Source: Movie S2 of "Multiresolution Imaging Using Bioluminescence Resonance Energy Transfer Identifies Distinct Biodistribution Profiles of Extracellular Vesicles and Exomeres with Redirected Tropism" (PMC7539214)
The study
The authors build PalmGRET, a GFP–Nanoluc fusion carrying a palmitoylation signal from GAP43, meant to attach it to membranes. They test whether it can be used to image cells and the particles cells release (extracellular vesicles and smaller particles), from single cells to whole mice.

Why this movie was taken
It is part of the basic test of the reporter in living cultured cells. Human embryonic kidney 293T cells stably expressing PalmGRET are imaged live at 37 °C on a widefield fluorescence microscope (63× oil lens) with SRRF, a computational super-resolution method. Green is GFP fluorescence from PalmGRET, excited by external light; no luciferase signal is shown. Single panel; the white box marks the region enlarged in Movie S3. The printed clock runs from 00:00 to 03:23 (min:s), 30 frames, so about 7 s apart if evenly spaced. Scale bar 10 µm. No treatment is described.

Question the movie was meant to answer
Where is the PalmGRET signal in and around living cells at this resolution, and does it change over a few minutes?

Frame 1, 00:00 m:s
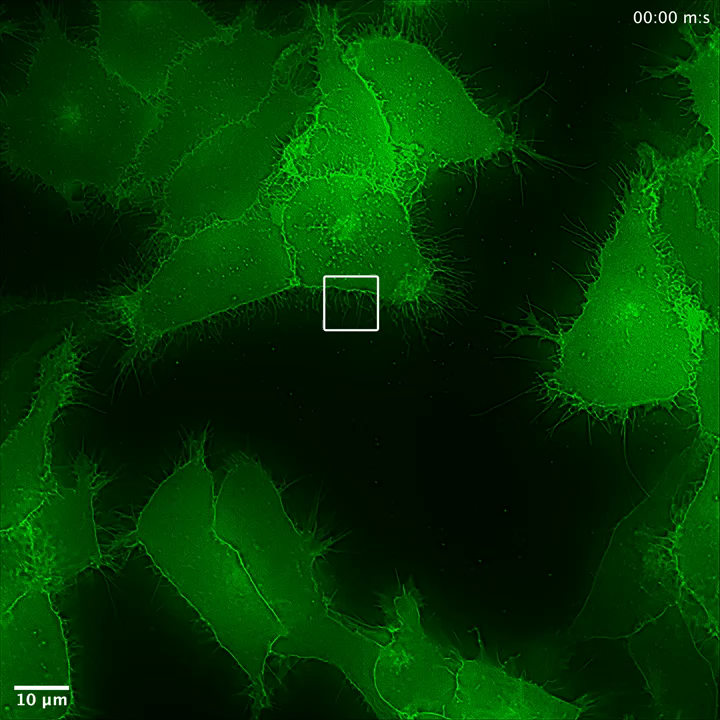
These HEK293T cells carry PalmGRET on their membranes, so GFP outlines each cell, its junctions and its finest protrusions. In other work, the GAP43 signal is palmitoylated on N-terminal cysteines, largely at the Golgi; the lipid anchors the protein to the cytoplasmic face of membranes, and vesicle traffic carries it to the plasma membrane. Any vesicle budding outward, or released from endosomes, could therefore carry the reporter away. The movie asks where the reporter sits and whether this changes within minutes.

At the start the cells are spread and adherent, in patches separated by open substrate. Free edges bear dense hair-like protrusions a few micrometres long, probably actin-based filopodia mixed with retraction fibres. Neighbours share a sharp bright line where two labelled membranes lie together, and some contacts are tangled with interlaced protrusions. The haze over the cell bodies probably comes from upper and lower membranes blurred together in widefield, though some unanchored reporter is possible. Several cells hold puncta and a brighter central cluster, consistent with Golgi or recycling endosomes, but no organelle marker confirms this. Brightness differs between cells, probably through expression level. Faint dots off the cells could be released particles, membrane remnants or SRRF noise; one frame cannot show release.

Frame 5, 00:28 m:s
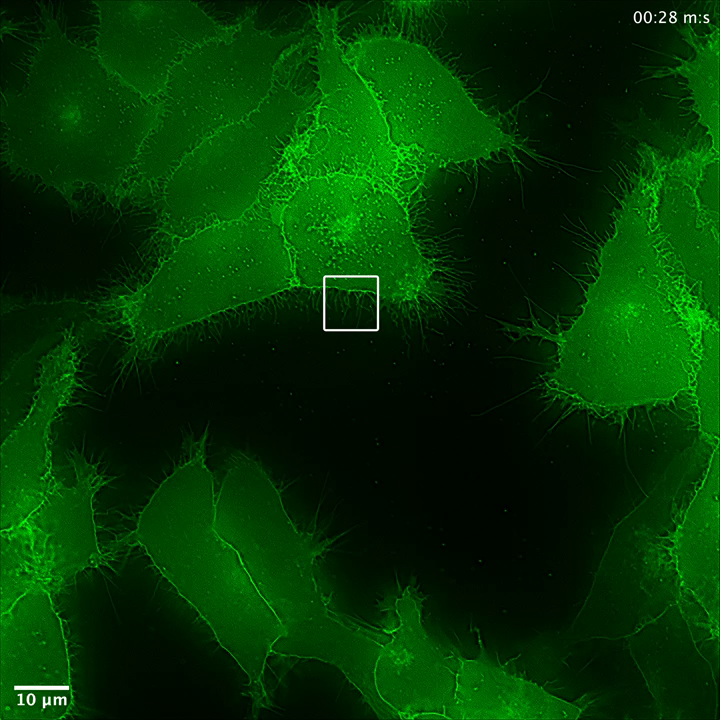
Over 28 seconds PalmGRET stays on outlines, junctions and protrusions, while the membrane of the central cell starts a local outgrowth inside the boxed edge. A short bright stub appears at the base of a fine protrusion around 00:14–00:28 and stands about half a micrometre out from the cell border. It could be an early plasma-membrane bud, a new filopodium or a fold; in other work, 293T cells carrying a palmitoylated GFP show bud-like structures on their surface and processes (PMC4435621). It remains joined to the cell.

Cell bodies and shared borders hold position, as expected of spread, adherent cells. Many fine protrusions shift their tips, probably through actin turnover and passive swaying, whereas long straight ones barely move, which fits retraction fibres. The central cell's ruffled corner also rearranges.

Haze falls over the large cell across the gap but rises in the spiky cell beside the elongated pair, so bleaching alone cannot explain it; focus probably shifts. Several off-cell dots stay in place, arguing against free diffusion. No release is visible.

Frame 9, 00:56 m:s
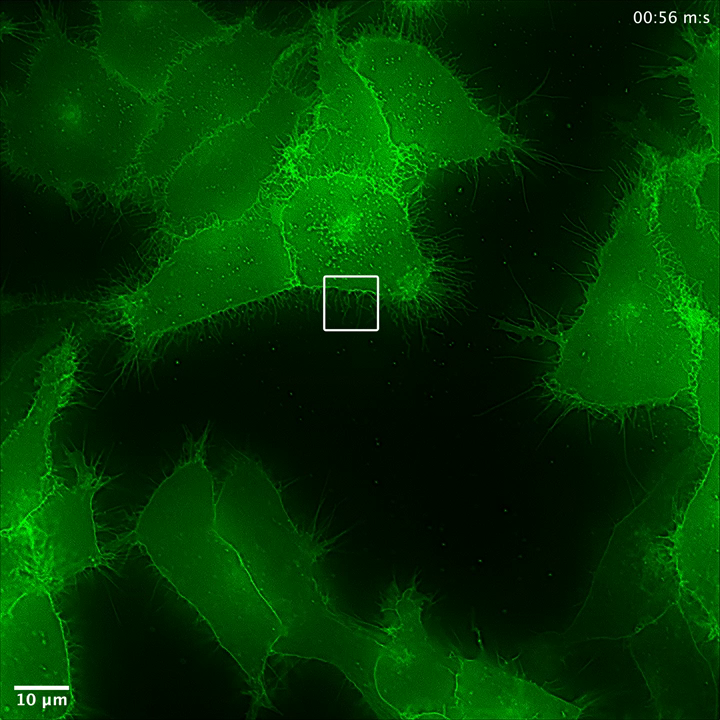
The cells remodel their edges locally while bodies and junctions stay anchored, and PalmGRET follows the membrane. In the boxed edge of the central cell the stub persists and by 00:49–00:56 ends in a rounded, brighter head, a shape consistent with a plasma-membrane bud or a short, thick protrusion. It stays attached.

On the large cell across the gap, membrane fills in between the spikes of the branched outgrowth and leaves a narrow blade, while its tip barely moves. This is probably actin-driven reshaping rather than net advance.

The central cell's ruffled corner forms a rounded patch with a partly ring-like outline around 00:42. Folding upper-surface ruffles could do this, perhaps an early macropinocytic cup, but no closure or uptake is visible. The knob-like end of a cell beyond the elongated pair loses its smooth outline and looks spikier.

Haze keeps falling in the large cell and the elongated pair but rises in the central group and the spiky cell. These opposite changes point to focus rather than bleaching or reporter loss. Many off-cell dots stay fixed, and no release is seen.

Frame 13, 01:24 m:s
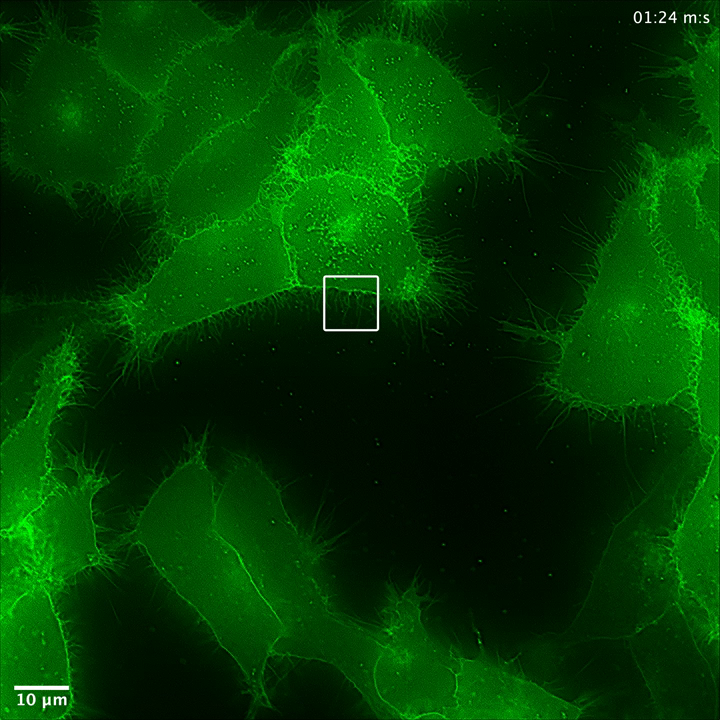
The cells continue small-scale edge remodelling, and the most bud-like site, inside the boxed edge of the central cell, grows slightly. Its bright head now stands about 0.6 µm from the border on a fainter neck, still attached. Either a membrane bud or a short actin-based protrusion could look like this.

The central cell's ruffled corner loses its ring outline, but the patch of folds keeps much the same area and brightness through 01:24. The membrane there is reshuffling its folds rather than flattening. The macropinocytic-cup idea gains no support, because no large labelled vacuole appears beneath, though one could lie out of focus.

The corner of the spiky cell gathers into a denser knot while its protrusions rearrange, probably by similar folding. Across the gap, the outgrowth is still a filled blade, but its front has drawn back about a micrometre and leaves two fine spikes ahead.

Junctions and the central cluster hold. Some puncta appear or vanish between frames, but many keep their positions. Haze no longer falls in the large cell and still rises in the spiky cell. No release is visible.

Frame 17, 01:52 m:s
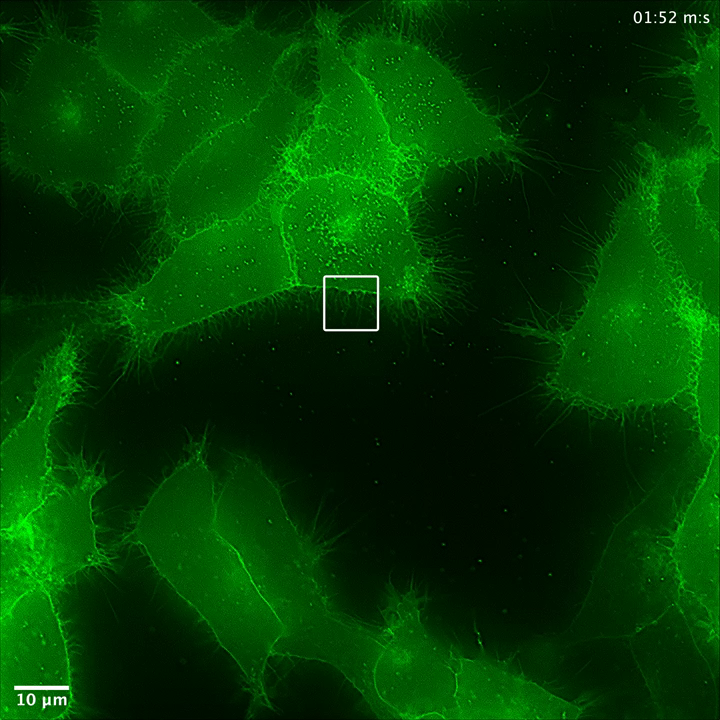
The cells stay anchored and keep PalmGRET in the same membrane pools, while remodelling is limited to particular edges. On the spiky cell, the knot of folds keeps most of its size and takes a looser, loop-like texture by 01:52, while the open loops beside it draw in and the spikes change angle. Local actin assembly and disassembly under the membrane would fit. A fine strand across the notch between this corner and its neighbour becomes clearer, probably a protrusion touching or overlapping the other cell, though contact cannot be confirmed.

The central cell's ruffled corner also keeps its cluster of folds. Across the gap, the blade narrows and its front withdraws further, leaving its spikes in place, as when a thin sheet retracts around stiffer actin cores or adhesion points.

In the boxed edge the bud-like knob remains attached, while the filopodia around it become faint and blurred. Off-cell dots sharpen over the same period, so this loss probably reflects focus sinking toward the substrate. Upper-left cells show more distinct puncta for the same likely reason. No shedding is visible.

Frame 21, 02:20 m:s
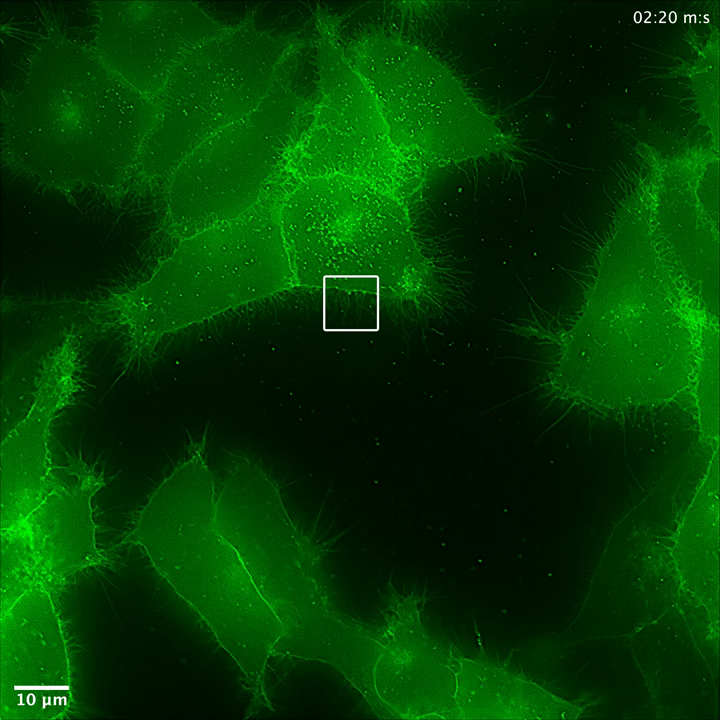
The cells enter a quieter stretch: they stay anchored, PalmGRET keeps its distribution, and edge activity stays at the same sites. In the boxed edge, the bud-like knob becomes a compact bright head just outside the central cell's border, with a faint neck at 02:13–02:20. A constricting bud could look like this, but so could a short protrusion whose stalk has left focus, and the head does not move away.

On the spiky cell, the knot of folds persists while its spikes change angle and spacing, so local actin turnover probably continues. The strand across the notch also persists, favouring a stable attachment or overlap, though contact remains unproven. The central cell's ruffled corner keeps its folds in a smaller area. Across the gap, the blade's front has withdrawn about 3 µm since 00:56, leaving two thin spikes extending beyond it.

The elongated cells hold their shared border, while small puncta and a short streak within one of them change between frames. These could be vesicles or tubular carriers, but surface microvilli would look similar. Off-cell dots remain fixed, and no release is visible.

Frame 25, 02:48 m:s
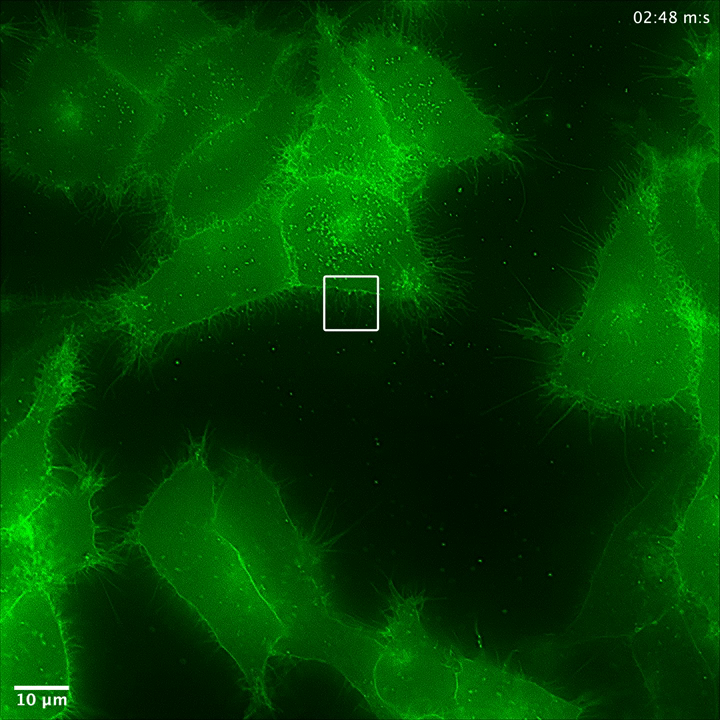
A new labelled particle comes into view beside the central cell while the cells themselves stay anchored. By 02:48 a bright dot appears in the open space within the boxed region, about 5 µm beyond the cell border, where at most a trace was visible a frame earlier. It could be a particle settling from the medium, a released vesicle or a protrusion tip entering focus. No path links it to the bud-like knob, which is still at the border, so its source is unknown.

At the notch beside the spiky cell, the strand reaching its neighbour becomes a brighter, straighter bridge from about 02:41. More membrane is probably gathered along it by thickening or bundling, although a focus shift would also brighten it. The knot beside it persists while its spikes re-angle.

The tapered end of the nearby elongated cell has a small cluster of folds that stretches into a line, shortens, then elongates again by 02:48, probably upper-surface membrane. The streak in that cell is gone, so it was transient.

Junctions in the upper-left group look softer, probably from focus, as their positions hold.

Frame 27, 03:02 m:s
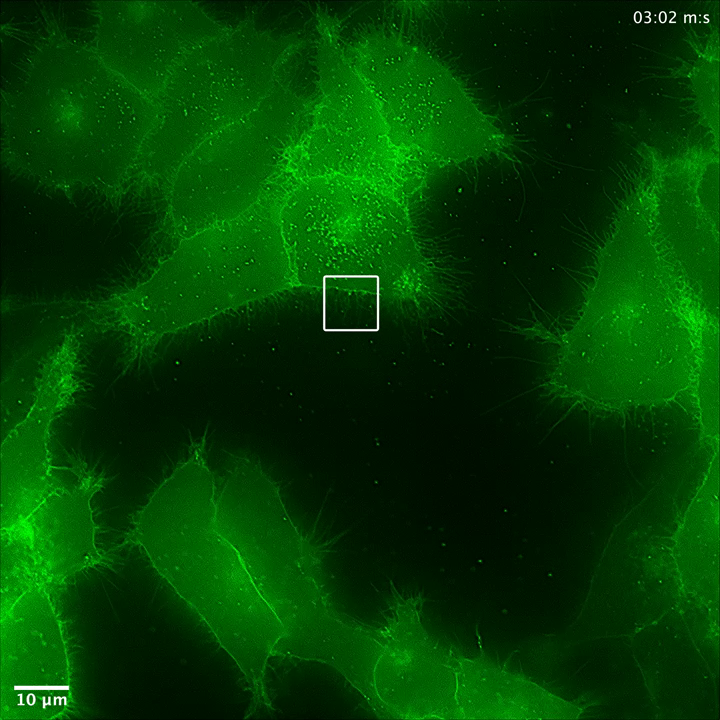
The cells stay in the quiet, anchored state, with PalmGRET on the same membranes. The particle that appeared beside the central cell stays where it first became visible, from 02:48 to 03:02. It therefore is not drifting freely and is probably attached to the substrate or to a protrusion too faint to see; this does not show where it came from. The bud-like knob keeps its bright head close to the border, and although the link between them is faint at 03:02, the head has not moved away.

At the notch beside the spiky cell, the bridge remains bright and straight about 20 seconds after it brightened. That makes a passing fold less likely, though a firm attachment to the neighbour is unproven. The adjoining spikes change angle, probably through actin turnover plus passive swaying.

The elongated cells keep their shared border, while small spots across them still differ between frames and cannot be followed as vesicles. The central cell's cluster and ruffled corner persist. This stability fits a membrane-anchored reporter, but it does not measure how fast PalmGRET exchanges within or between membranes.

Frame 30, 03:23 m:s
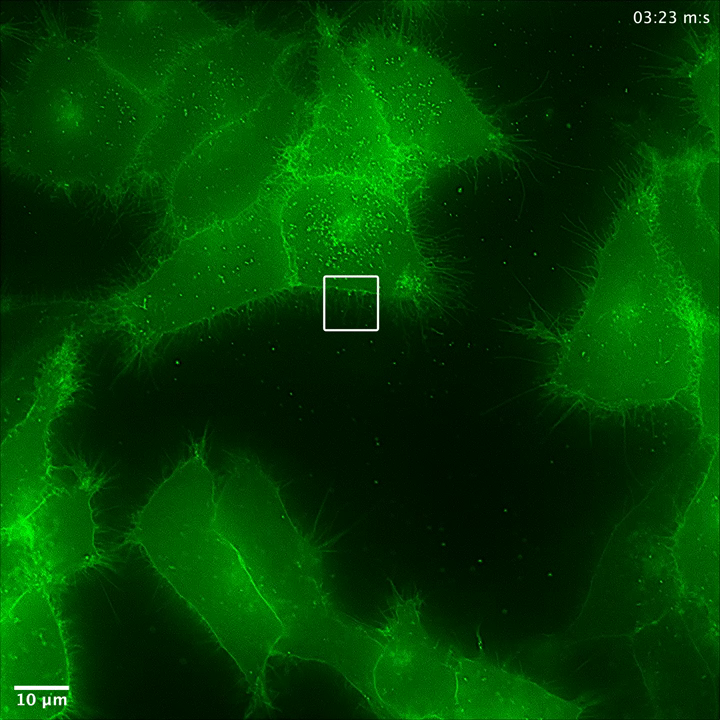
The cells finish anchored and quiet, with PalmGRET still on outlines, junctions, protrusions and intracellular puncta. In the boxed edge, the central cell's bud-like knob ends as a bright head roughly 0.6–0.7 µm out, joined to the border by a thin stalk at 03:23. It has therefore lasted about three minutes without visible scission. The late particle nearby also stays in place.

At the notch beside the spiky cell, the bridge persists but is now dimmer and slightly bowed, so it is probably a flexible membrane strand under little tension, or is leaving focus. The neighbouring folds and spikes only change angle and spacing. Across the gap, the former blade is a short body with thin spikes ahead. The central cell keeps its cluster and a compact ruffled corner.

Over these three minutes the reporter's broad distribution is stable, while local brightness follows membrane shape and a slow focus change that softens junctions and sharpens off-cell dots. This supports membrane labelling in living cells, but at 7-second sampling and without other markers the movie cannot identify the puncta or establish that the off-cell dots are released vesicles.

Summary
PalmGRET is designed to attach to membranes through palmitoylation, so its GFP signal reports where labelled membrane lies, folds or overlaps. Throughout 00:00–03:23 it marks the HEK293T cells' outlines, junctions, fine protrusions, puncta and central clusters. The cells stay anchored while their edges remodel, probably through actin turnover. In the boxed edge of the central cell, a bud-like stub appears around 00:14–00:28, gains a bright rounded head by 00:56 and reaches about 0.6–0.7 µm, still joined to the cell at 03:23. A separate particle appears about 5 µm beyond that edge by 02:48 and stays fixed. The same cell's ruffled corner is briefly ring-like around 00:42, then keeps a cluster of folds that slowly becomes compact. Across the gap, a branched outgrowth fills into a blade by 00:56, then its front withdraws 3–4 µm by 02:48, leaving thin spikes. The spiky cell gathers a lasting knot of folds by 01:17–01:24, and a bridge beside it brightens from about 02:41, persists, and dims and bows by 03:23.

Junctions and filopodia soften while off-cell dots sharpen, and haze rises in some cells as it falls in others. Slow focus drift explains this better than bleaching alone.

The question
The movie answers this partly. Every frame places PalmGRET on cell borders, junctions and protrusions, with additional puncta and central clusters, and this pattern lasts to 03:23. Within it, signal follows local membrane shape: the bud-like knob (00:14–03:23), the blade's filling and withdrawal, and the late bridge. Puncta grow clearer in the upper-left cells, but in the central cell their number changes little and most occupy sites already labelled at 00:00; focus is the likeliest cause. Off-cell dots are present and mostly immobile. One new dot arrives near the boxed edge, but none is seen leaving a cell. Without organelle or vesicle markers, the movie cannot identify the puncta, prove the dots are released particles, or measure reporter exchange.

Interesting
1. The bud-like knob (00:14–03:23) grows, rounds up and keeps a thin stalk without visible scission. In other work, 293T cells with palmitoylated GFP show similar bud-like structures (PMC4435621). Confidence in its growth is high; that it is a forming vesicle, low, since a short filopodium or fold would look alike. Faster z-stacks with actin and ectosome markers, followed by electron microscopy of the same site, would separate these.

2. A new particle appears by 02:48 about 5 µm from the boxed edge, with no visible path from the knob. Confidence in its appearance is high; in its origin, low. It may have settled from the medium, been released nearby or entered focus. Focus-locked imaging at sub-second intervals, with flow to remove particles already in the medium, would test this.

3. Across the gap, the blade fills between spikes by 00:56 and then withdraws, leaving the spikes. Confidence in the sequence is high; in its cause, moderate. Actin and adhesion reporters, with and without Arp2/3 inhibition, would show whether the sheet alone depends on branched actin.

